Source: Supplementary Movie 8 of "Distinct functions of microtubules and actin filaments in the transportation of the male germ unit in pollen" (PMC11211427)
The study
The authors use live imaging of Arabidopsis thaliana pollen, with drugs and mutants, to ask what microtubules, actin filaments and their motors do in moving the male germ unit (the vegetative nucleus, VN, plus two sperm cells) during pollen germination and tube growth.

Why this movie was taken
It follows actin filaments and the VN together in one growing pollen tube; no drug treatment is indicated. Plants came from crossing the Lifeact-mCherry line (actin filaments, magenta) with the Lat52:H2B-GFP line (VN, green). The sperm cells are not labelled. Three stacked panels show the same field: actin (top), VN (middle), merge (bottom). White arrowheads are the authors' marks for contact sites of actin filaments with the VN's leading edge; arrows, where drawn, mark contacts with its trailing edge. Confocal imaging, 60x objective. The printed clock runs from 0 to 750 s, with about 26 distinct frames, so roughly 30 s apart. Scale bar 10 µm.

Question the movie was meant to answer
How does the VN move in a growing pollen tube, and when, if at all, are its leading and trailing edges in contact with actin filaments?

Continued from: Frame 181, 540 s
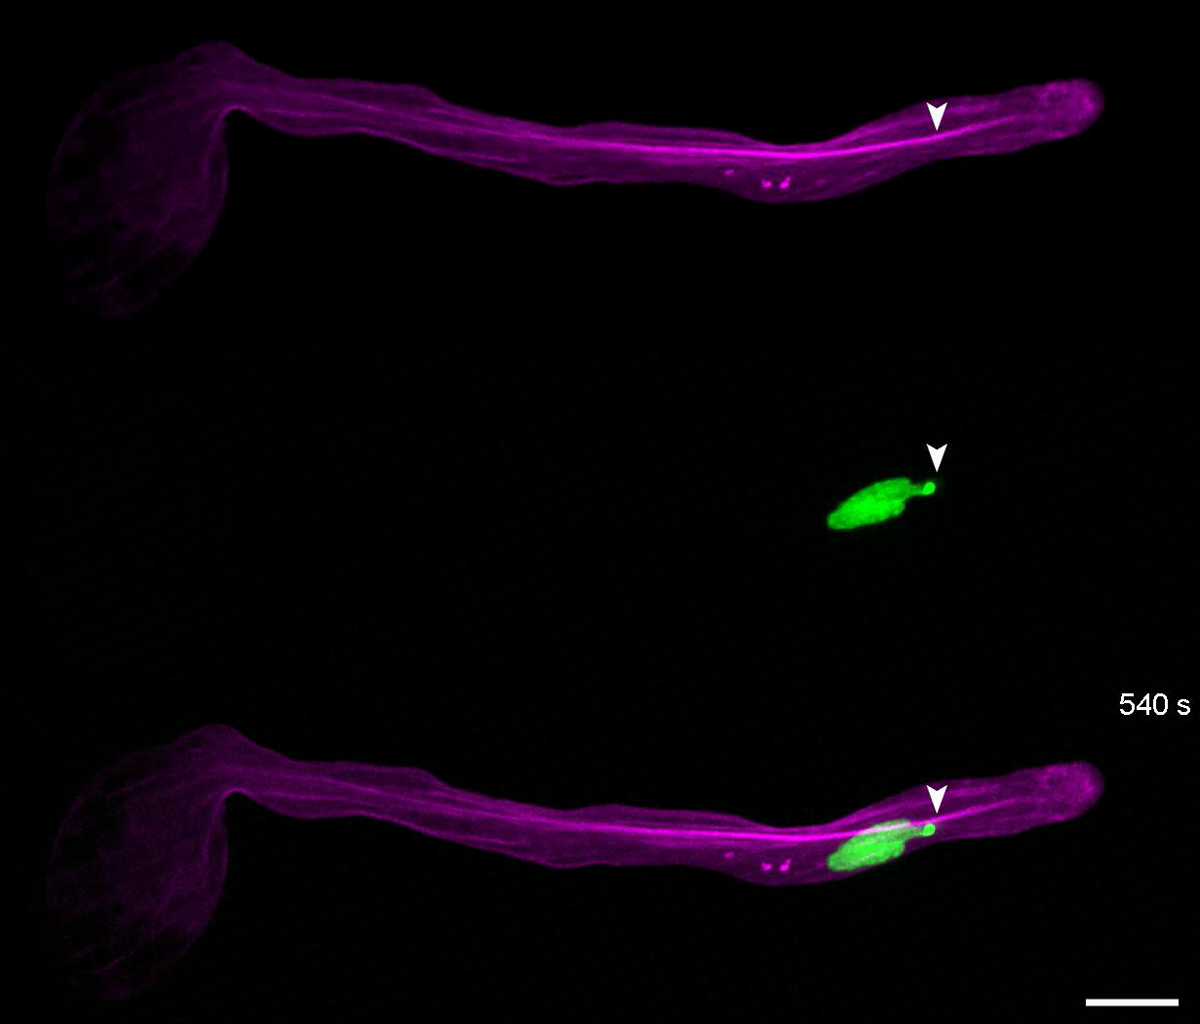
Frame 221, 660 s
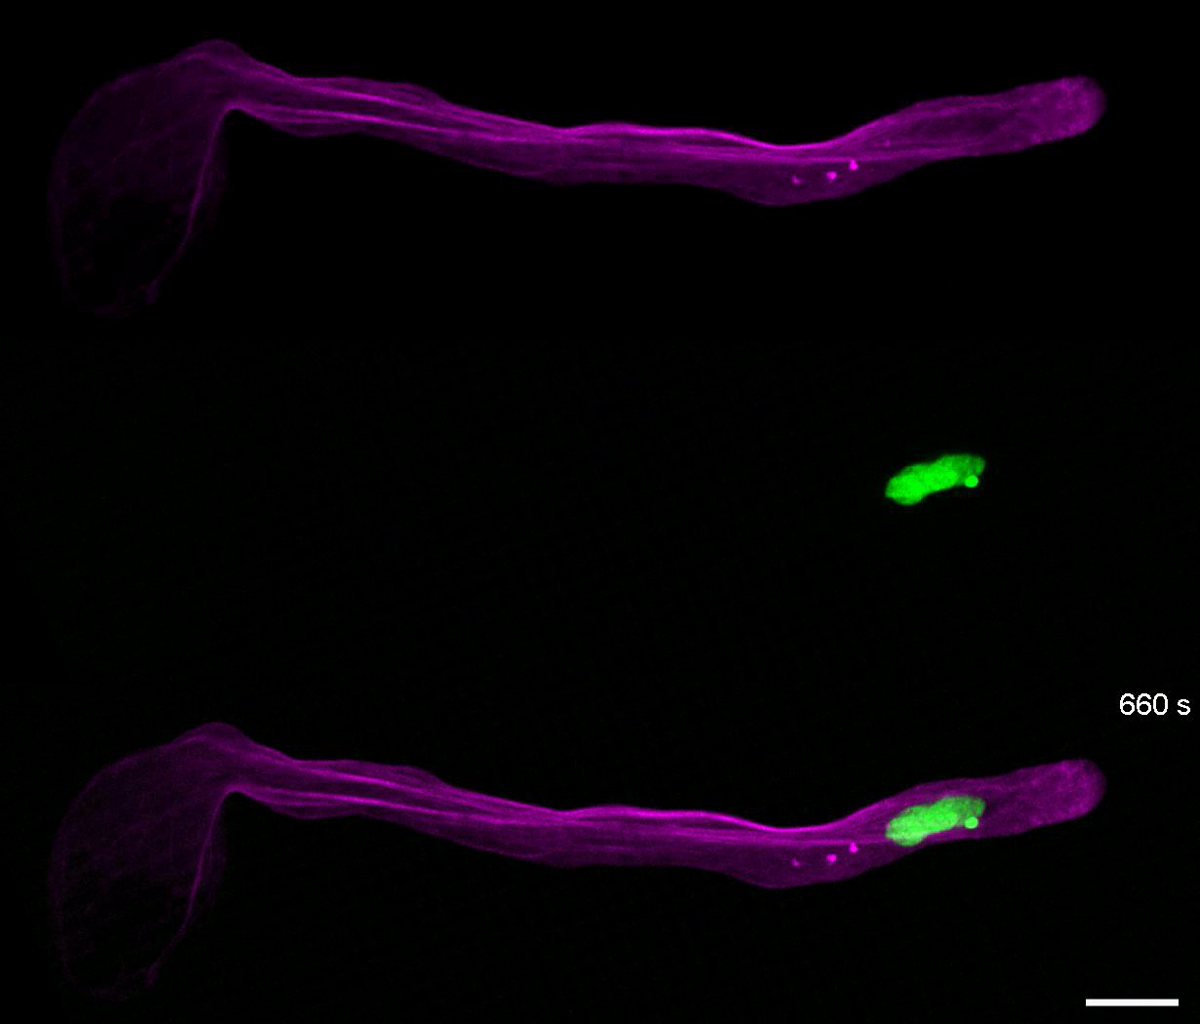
The vegetative cell has stopped extending, yet it still moves its nucleus. The apex gains nothing measurable over these 120 s, continuing the earlier slowing; the cause is unknown. The VN therefore does not need tip growth to advance, and the front-to-apex gap falls from about 18 to 13.5 µm.

Until 600 s the VN stalls and slips back by about 1 µm, while its dense H2B knob comes to sit against the main body. The knob stays distinct at the front through 660 s, when it is a round spot on one side, so it has not merged with the nucleus. No contact is marked at 570–600 s, although the long cable persists and overlies the front. At 630 s both ends are marked: the front advances about 3 µm, the rear only about 1 µm. By 660 s neither is marked; the rear springs forward about 6 µm and the front nearly 4 µm. The VN as a whole thus surges without a marked contact. Release of the rear could explain its larger step but not the front's.

The Lifeact-positive bodies stall, slip and surge with the rear, by about 6 µm in the last step, so streaming or shared transport may contribute. Meanwhile the cable divides into several shank bundles, and none dominates alongside the VN at its fastest.

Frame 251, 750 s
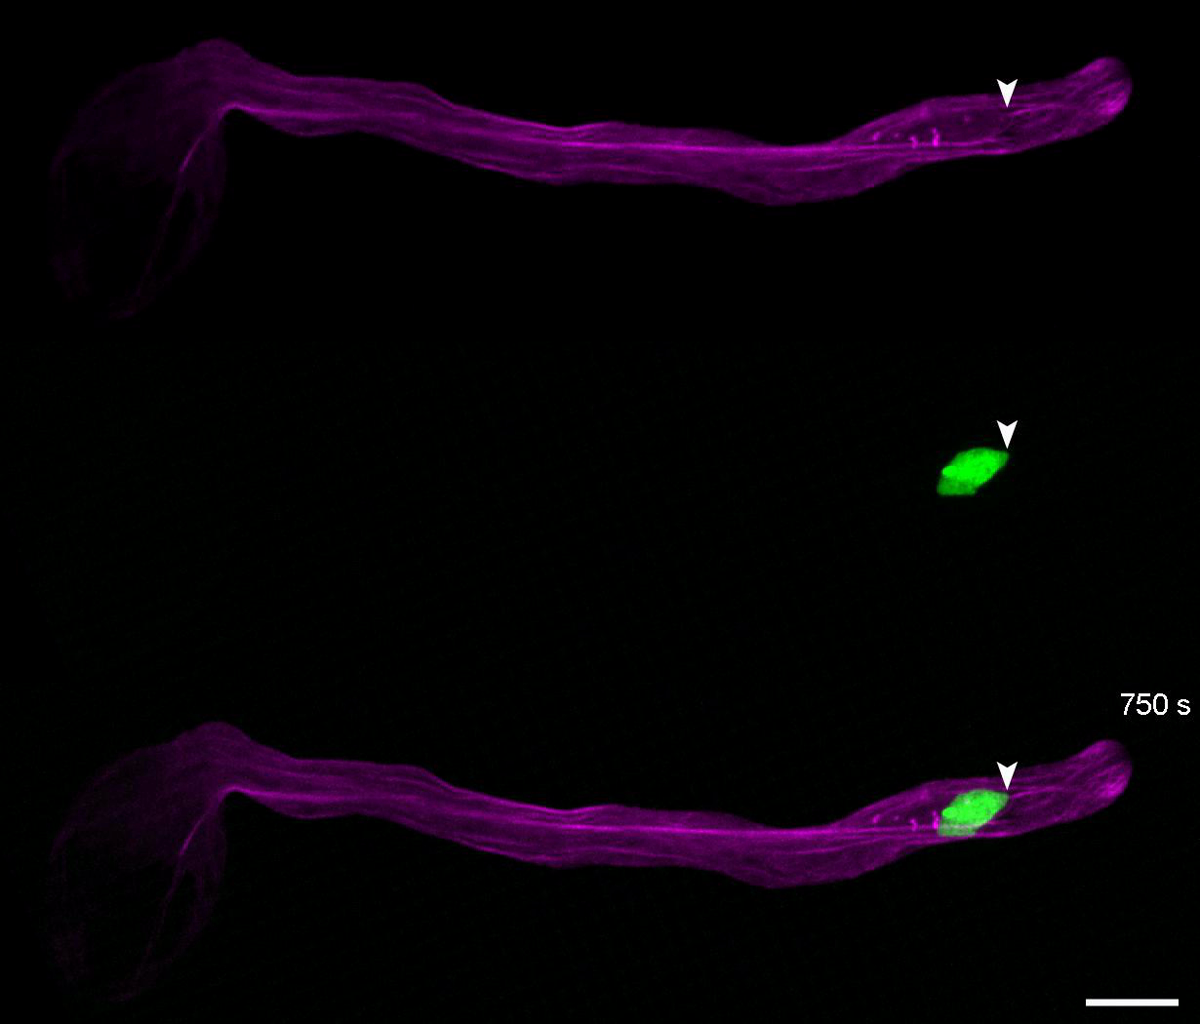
The vegetative cell resumes tip growth, so the arrest seen at 660 s was a pause. The apex gains about 1.5 µm by 720 s, then about 2 µm more as it turns toward one flank. The VN stalls at first, then its rear surges about 4 µm by 720 s and its front nearly 3 µm. Both then gain less than 1 µm, so the VN shortens from about 11 to 8 µm and the gap ends near 13–14 µm. The VN's total H2B signal also drops by about a quarter, so part of this shortening may be the nucleus tilting or leaving the imaged depth. A dense H2B spot lies near its rear at 750 s, so the dense body has probably shifted back from the front.

Actin reorganises alongside: the diffuse subapical signal becomes distinct filaments reaching toward the apex, and a straight shank cable now passes the nucleus. The authors mark front contact only at 750 s, after the surge, so visible contact neither preceded this advance nor immediately sped it up; a missed contact or microtubule motors remain possible. The Lifeact-positive bodies surge too, cross the cable and reach the VN's rear, consistent with streaming or shared actin-based transport. Overall, front contact is intermittent and often, but not always, accompanies VN movement.

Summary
The pollen tube grows at its tip while carrying its nucleus forward inside it. Over 750 s the apex extended about 46 µm and the VN's front travelled about 66 µm, so the front-to-apex gap fell from about 34 to 13–14 µm. The VN moved in phases. It left the grain and outran the tip (0–150 s), then held a plateau near 23–24 µm (to 330 s). It closed in again (to 420 s), stalled and restarted (450–540 s), and kept advancing intermittently while the tip paused (about 540–690 s). Tip growth had resumed by 720–750 s.

The VN's front and rear often moved separately, so it stretched and shortened, from about 20 µm at 0 s to 8 µm at 750 s. This suggests forces acting locally on each end. Actin was remodelled within tens of seconds, switching between single thick cables and several thinner ones. Actin probably contributes tracks, pulling and restraint, but microtubule motors and streaming, neither labelled here, could also contribute. In other tubes of this study, vesicles stream forward while the VN advances and backward while it retreats.

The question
The movie answers this partly. It clearly shows that the VN moves forward in surges and stalls, changing shape, and can advance without tip growth (600–660 s). Actin contact is intermittent. The authors mark the front at 0, 60–120, 240–330, 390–420, 540, 630 and 750 s, and the rear at 150, 210, 240, 330 and 630 s; at 240, 330 and 630 s both ends are marked. In 30 s intervals that ended with a marked front, the front had advanced 3.8 µm on average, against 1.7 µm otherwise, and the four intervals in which it slipped back (ending at 480, 570, 600 and 690 s) all ended unmarked. The interval after a marked front was no faster than others, so contact accompanies advance without predicting it, and the VN also moved without a mark (150, 210, 360, 510, 660, 720 s). Rear contact occurred with both movement and slowing. Whether contacts bear force, and what microtubules do, cannot be judged from one untreated tube sampled every 30 s.

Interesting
1. The VN carries a small H2B-dense body, about 1.3 µm wide, that shifts along it from front to rear and back, protrudes on a neck at 540 s, and is still distinct at 660 s. A similar spot sits on the VN of an ungerminated grain in this study, and in another tube one travels ahead, separate from the VN. It may be a discrete chromatin body tethered to the nucleus, or a lobe. Confidence: high that it persists, low for identity. Test: image a nuclear-envelope marker with H2B at faster intervals, and cut nearby actin by laser.

2. Lifeact-positive bodies follow the VN as a loose group, staying mostly within about 10 µm of its rear over the whole journey; they lag, catch up, and surge with the rear at 660 and 720 s. Free streaming would be expected to scatter them, so they may be loosely linked to the germ unit, perhaps near the unlabelled sperm cells. Confidence: moderate for linked transport, low for identity. Test: co-label sperm cells and organelles and track them with the VN in myosin XI mutants.

3. The grain loses over 80% of its Lifeact signal by 750 s. The older shank dims by about half, but the total signal in the lengthening tube is maintained. Cytoplasm is probably moving out of the grain into the tube, perhaps as a vacuole fills the space; bleaching alone would dim both. Confidence: moderate, because focus could contribute. Test: image cytosolic and tonoplast markers in full z-stacks.

